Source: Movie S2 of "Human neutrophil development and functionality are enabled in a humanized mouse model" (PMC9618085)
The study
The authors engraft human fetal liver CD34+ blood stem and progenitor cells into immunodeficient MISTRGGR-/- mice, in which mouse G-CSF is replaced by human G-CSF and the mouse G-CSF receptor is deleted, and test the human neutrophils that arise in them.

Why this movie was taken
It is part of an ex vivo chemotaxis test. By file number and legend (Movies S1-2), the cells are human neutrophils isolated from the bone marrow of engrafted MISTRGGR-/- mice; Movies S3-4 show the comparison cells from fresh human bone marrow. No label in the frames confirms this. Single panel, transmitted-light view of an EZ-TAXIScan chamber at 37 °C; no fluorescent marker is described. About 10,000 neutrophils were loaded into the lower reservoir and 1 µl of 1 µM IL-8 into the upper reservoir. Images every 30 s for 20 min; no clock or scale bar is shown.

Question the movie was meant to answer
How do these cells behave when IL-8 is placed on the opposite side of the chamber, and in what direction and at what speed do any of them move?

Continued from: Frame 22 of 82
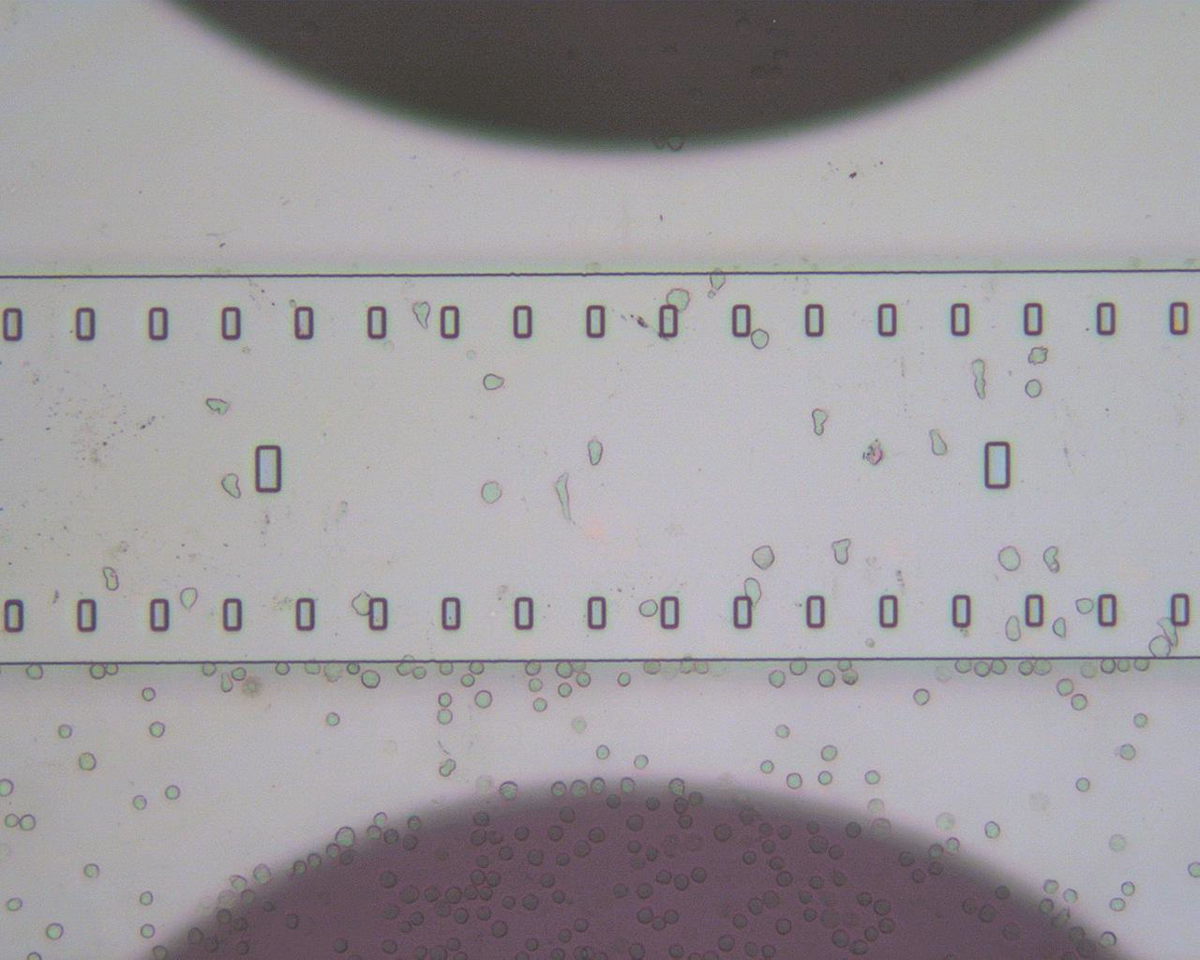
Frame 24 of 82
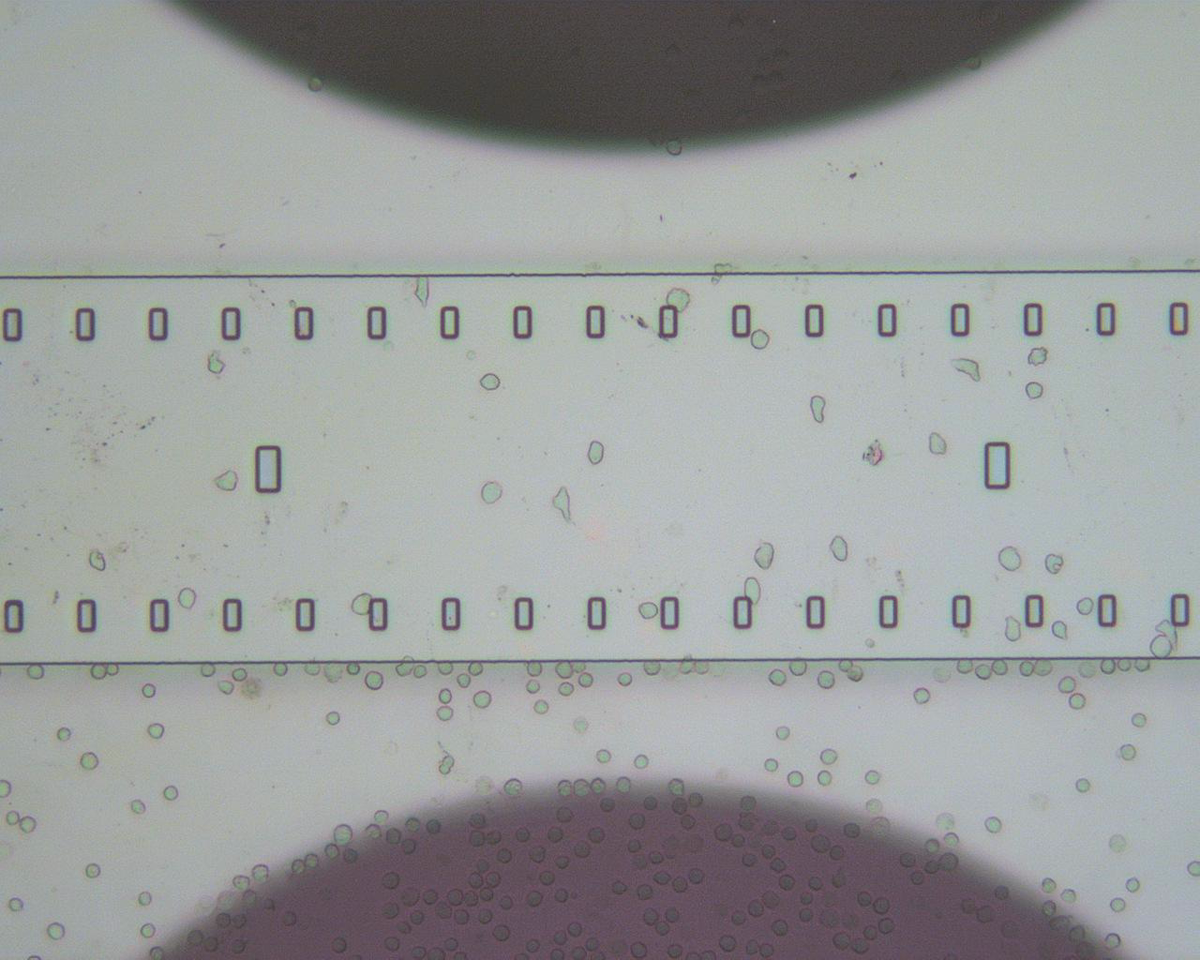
The leading neutrophil has moved most of its body over the lip into the IL-8 reservoir, where its outline is faint and irregular, but its rear knob is still on the terrace. The crossing is therefore unfinished after this minute, much slower than its open crawling, perhaps because the rear stays attached at the edge. A second cell, between the upper pillars, advances about 15 µm/min on the assumed 260 µm terrace, and its front now touches the lip.

The fast cell past the left large pillar turns first, gaining about 8 µm, then covers about 20 µm in the next 30 s. Reorientation thus precedes a burst, and its direction stays up-gradient. The cell it overtook still stalls, rounding and then pointing away from the pillar. The leading cell by the right large pillar swings broadside and slows to under 10 µm/min, while the steady far-flank cell keeps about 9 µm/min. The pale, stretched cell withdraws its up-gradient end, another failed extension.

Entrance cells hardly travel and no new entry is clear. Round cells lie at the far reservoir's rim; the first was there before any cell had crossed, so they probably drifted in and should not be counted as migrants.

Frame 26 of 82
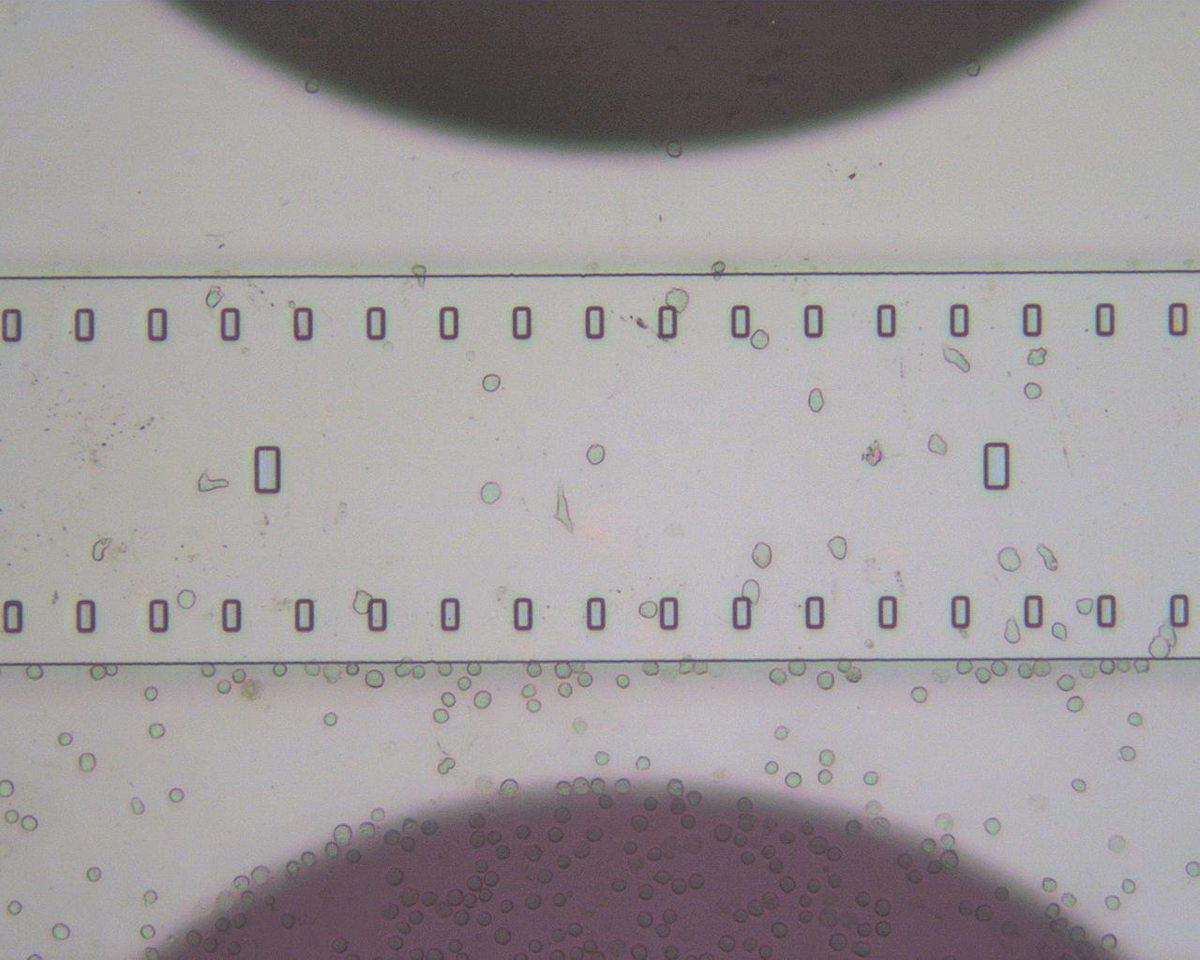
The fastest neutrophil now sustains a burst, covering about 22 µm in each 30 s, or roughly 45 µm/min on the assumed 260 µm terrace. It passes beside an upper pillar and nears the IL-8 side, so its reorientation did lead into rapid crawling up-gradient. A second cell squeezes across the lip more slowly: its wider body is now in the IL-8 reservoir while a narrow rear remains on the terrace. The first arrival appears as a compact, rounded cell just beyond the edge, probably relaxing once free of confinement.

Beside the left large pillar, the stalled cell extends a narrow process away from the pillar, then shifts its body into it, leaving a thin tail. Protrusion thus precedes body movement, but the path is sideways, about 10 µm. By contrast, the broadside leader right of centre swings back obliquely up-gradient while gaining under 10 µm.

The pale cell stretches again, mainly toward the loading reservoir, without travelling. No new entry is clear.

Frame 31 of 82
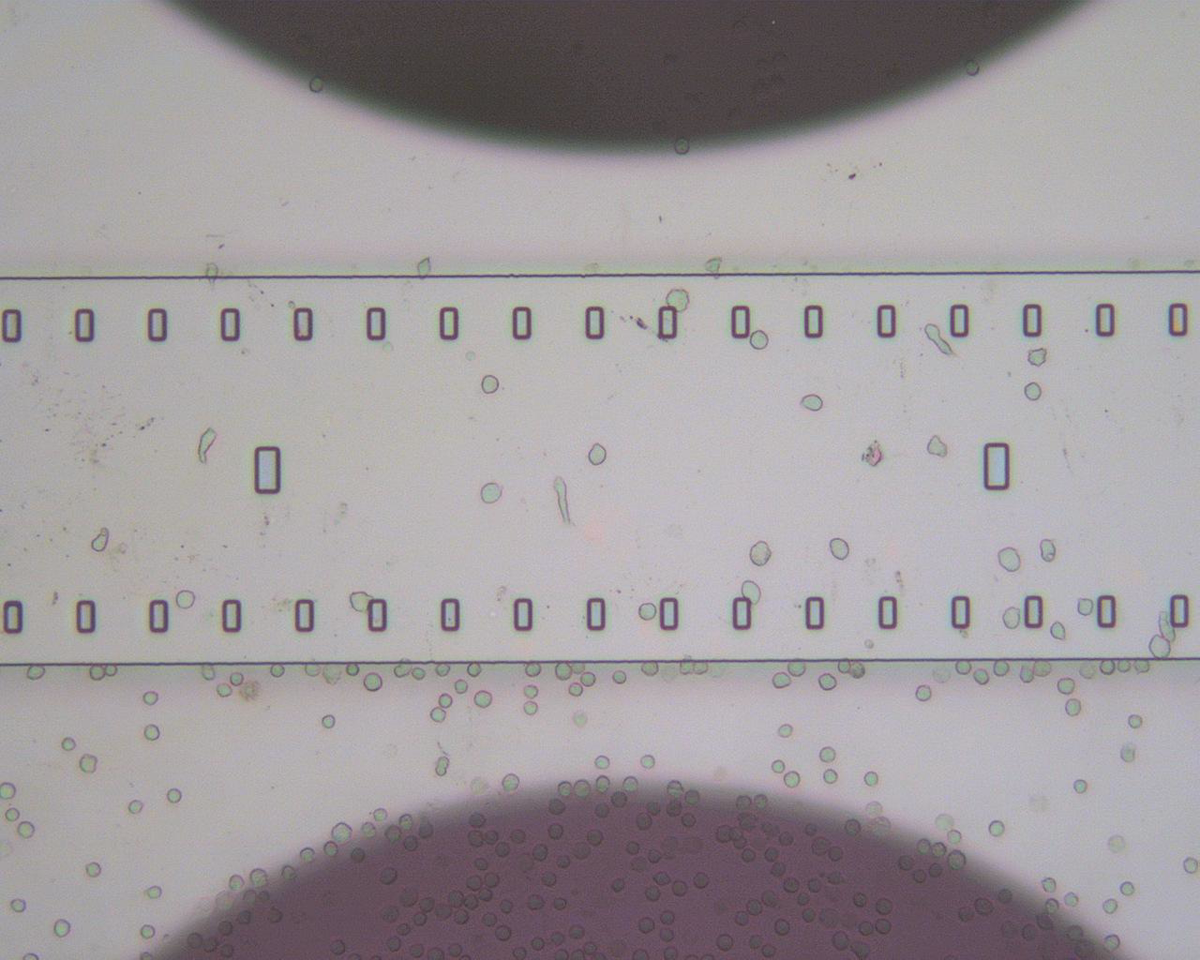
The fastest neutrophil has crossed the lip into the IL-8 reservoir, where it now shows only as a faint outline with a thin remnant still reaching back onto the terrace. Its body passed the edge within about 30 s, far quicker than the leader's. It has therefore travelled the whole terrace from the loading side in about 7 min, averaging about 37 µm/min on the assumed 260 µm length. The second migrant has pulled its narrow rear off the terrace, as expected if rear contraction completes the exit. Both earlier arrivals stay beside the edge but are angular or tapered again, so the first one's rounding was temporary.

The cell that had strayed sideways beside the left large pillar regains its course. It first bends its long axis up-gradient, then crawls about 25 µm over 2.5 min (about 10 µm/min), which favours continued gradient sensing. On the right, the slender cell bends sideways, then swings its front up-gradient and stretches toward the upper pillars, averaging only about 7 µm/min, as if rebuilding its front is the slow step. The far-flank cell, which had climbed steadily, stops in the upper third and rounds up.

Near the entrance, one pear-shaped cell rounds up after a short advance, and another stretches briefly and recoils. With no clear new entry, departures increasingly leave behind cells that change shape but barely travel.

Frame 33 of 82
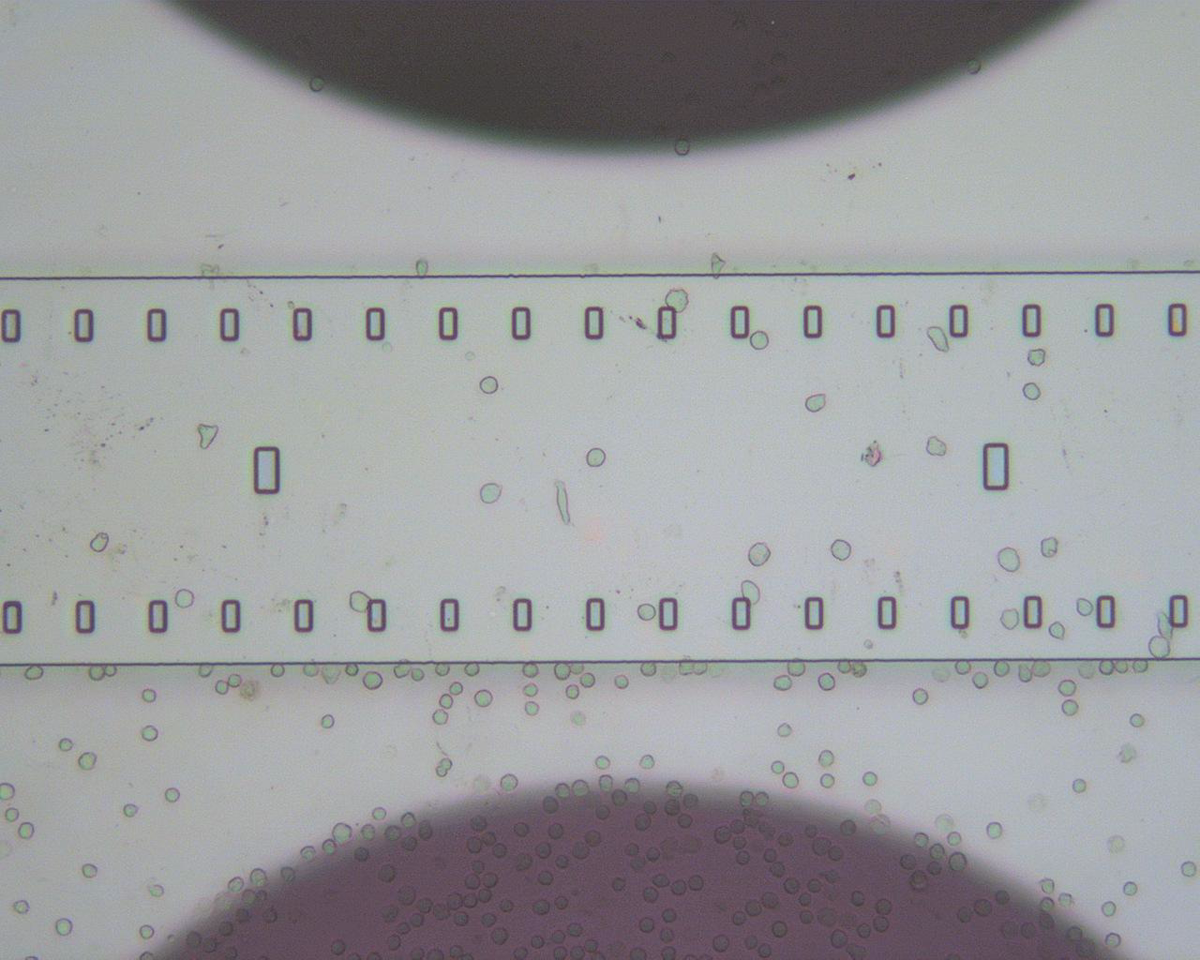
The two neutrophils still crawling on the terrace have mostly switched from stretching to drawing in their rears, so they change shape more than they travel. Beside the left large pillar, the cell first pulls up its tapered rear by about 8 µm, then spreads into a wedge with its broad side toward IL-8. Its front gains only about 2 µm, so its body advances roughly 6 µm/min (assuming a 260 µm terrace). This probably reflects myosin II contraction while actin widens the front.

The slender cell approaching the right upper pillars also shortens and thickens, but its front scarcely moves. Its earlier stretch has therefore not yet become an advance, perhaps because the new front is not gripping well enough.

Several others, including an oval cell near the entrance and one at mid-terrace, become rounder in place, consistent with weakening polarity. No new cell enters or crosses the IL-8-side lip, so directed movement is now confined to very few cells.

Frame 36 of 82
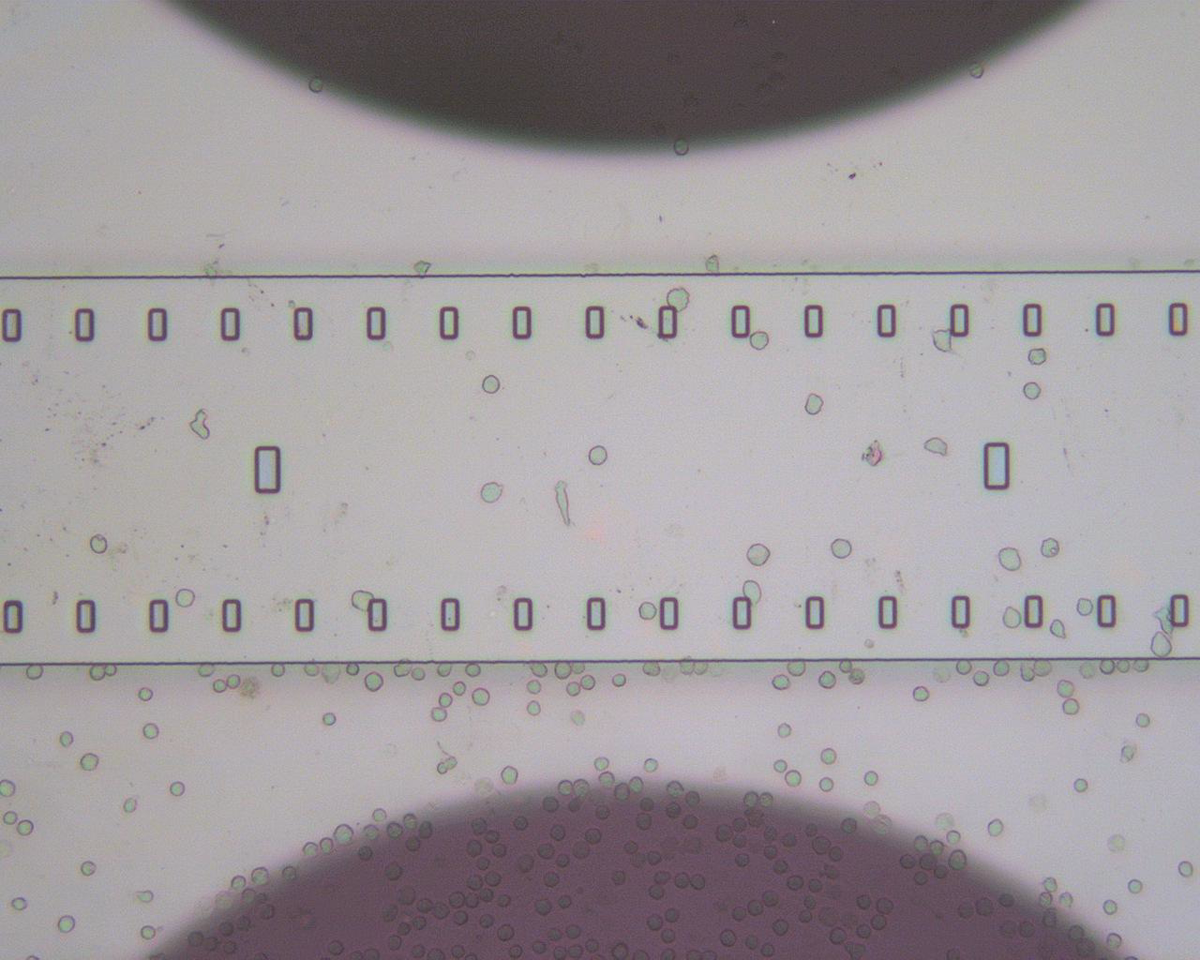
Directed crawling has almost stopped, although several neutrophils still reshape, so protrusion continues without producing much travel. The only clear mover is the cell beside the left large pillar. Over 90 s, it turns its wedge into a long, bent form angled away from the pillar, shifts obliquely, then swings upright with a narrow process toward IL-8. Its body gains about 7 µm up-gradient, only about 5 µm/min on the assumed 260 µm terrace. It probably keeps sensing the gradient but repeatedly rebuilds its front instead of sustaining one.

The formerly slender cell at the right upper pillars broadens into an angular shape against a pillar without advancing, so the obstacle may be hindering it. Near the right large pillar, another cell draws out a point sideways but stays put.

Arrivals beyond the IL-8-side lip also keep changing shape near the edge. No cell clearly enters or leaves the terrace, while the round reservoir cells remain unpolarised, so a responsive minority probably accounted for the earlier migration.

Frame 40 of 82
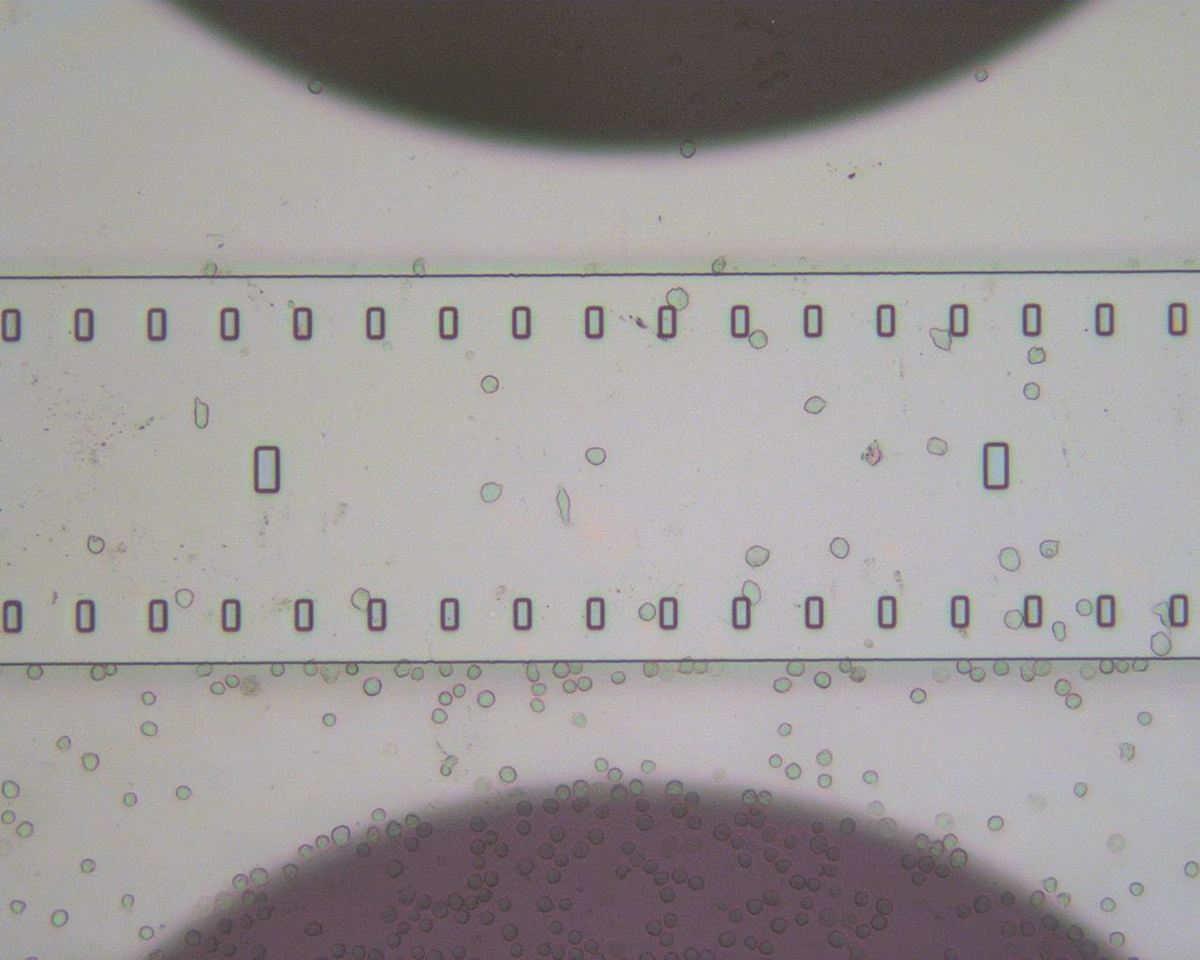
Directed migration has nearly ceased, with one neutrophil still inching toward IL-8. The cell beside the left large pillar resolves its bent, narrow-fronted shape into a smoother, upright ellipse aligned with the gradient, yet gains only about 7 µm in 2 min (3–4 µm/min on the assumed 260 µm terrace). Realignment no longer leads into a burst, as it did for the faster cells. Its front may be pushing or gripping too weakly, or the IL-8 gradient may be flattening; this movie cannot separate these.

Elsewhere, reshaping is brief and local. The cell near the right large pillar withdraws its sideways point and rounds up, and a cell pressed against an entrance pillar spreads a pointed edge without leaving it. The angular cell at the upper pillars and the pale, stretched cell stay put.

The earlier arrivals remain close beyond the IL-8-side lip. No cell enters or exits the terrace, and the reservoir cells only drift slightly while round, so recruitment has not resumed.

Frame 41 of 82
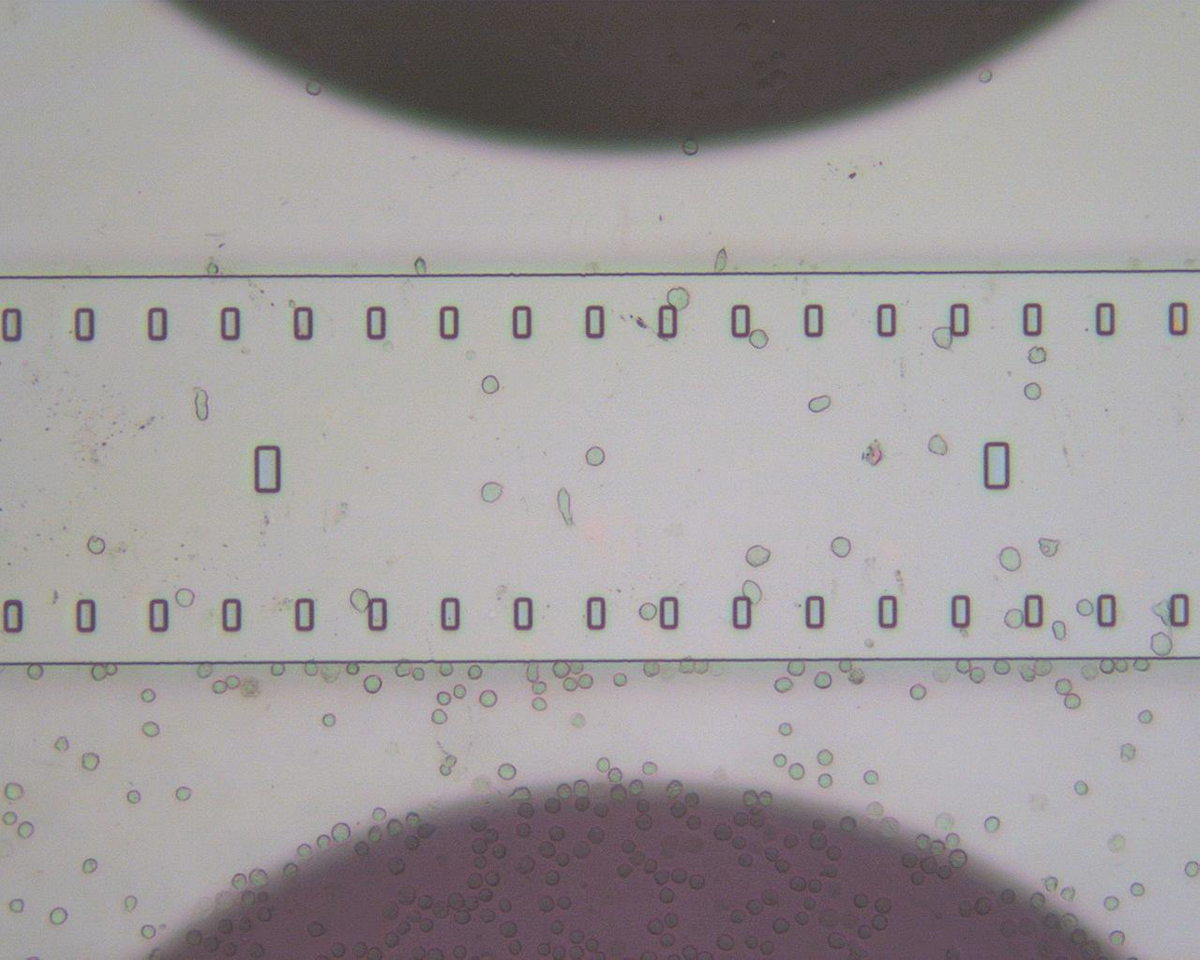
The neutrophil beside the left large pillar speeds up again, so its smooth, aligned phase was a pause from which crawling could restart. Its front and rear both move about 5–7 µm toward IL-8 in 30 s (about 10–13 µm/min on the assumed 260 µm terrace), while its body becomes slightly waisted. Protrusion and rear retraction therefore appear coupled again, and this cell probably still senses a usable gradient, although one interval does not make a sustained run.

Two arrivals beyond the IL-8-side lip become more tapered, and one stretches away from the edge, moving a few micrometres further in. They remain able to polarise after leaving the terrace.

On the terrace, the far-flank cell that stopped below the upper pillars lengthens mostly sideways and shifts only a few micrometres, and the angular cell against its pillar softens in outline without travelling. Entrance cells stay put, and nothing new enters.

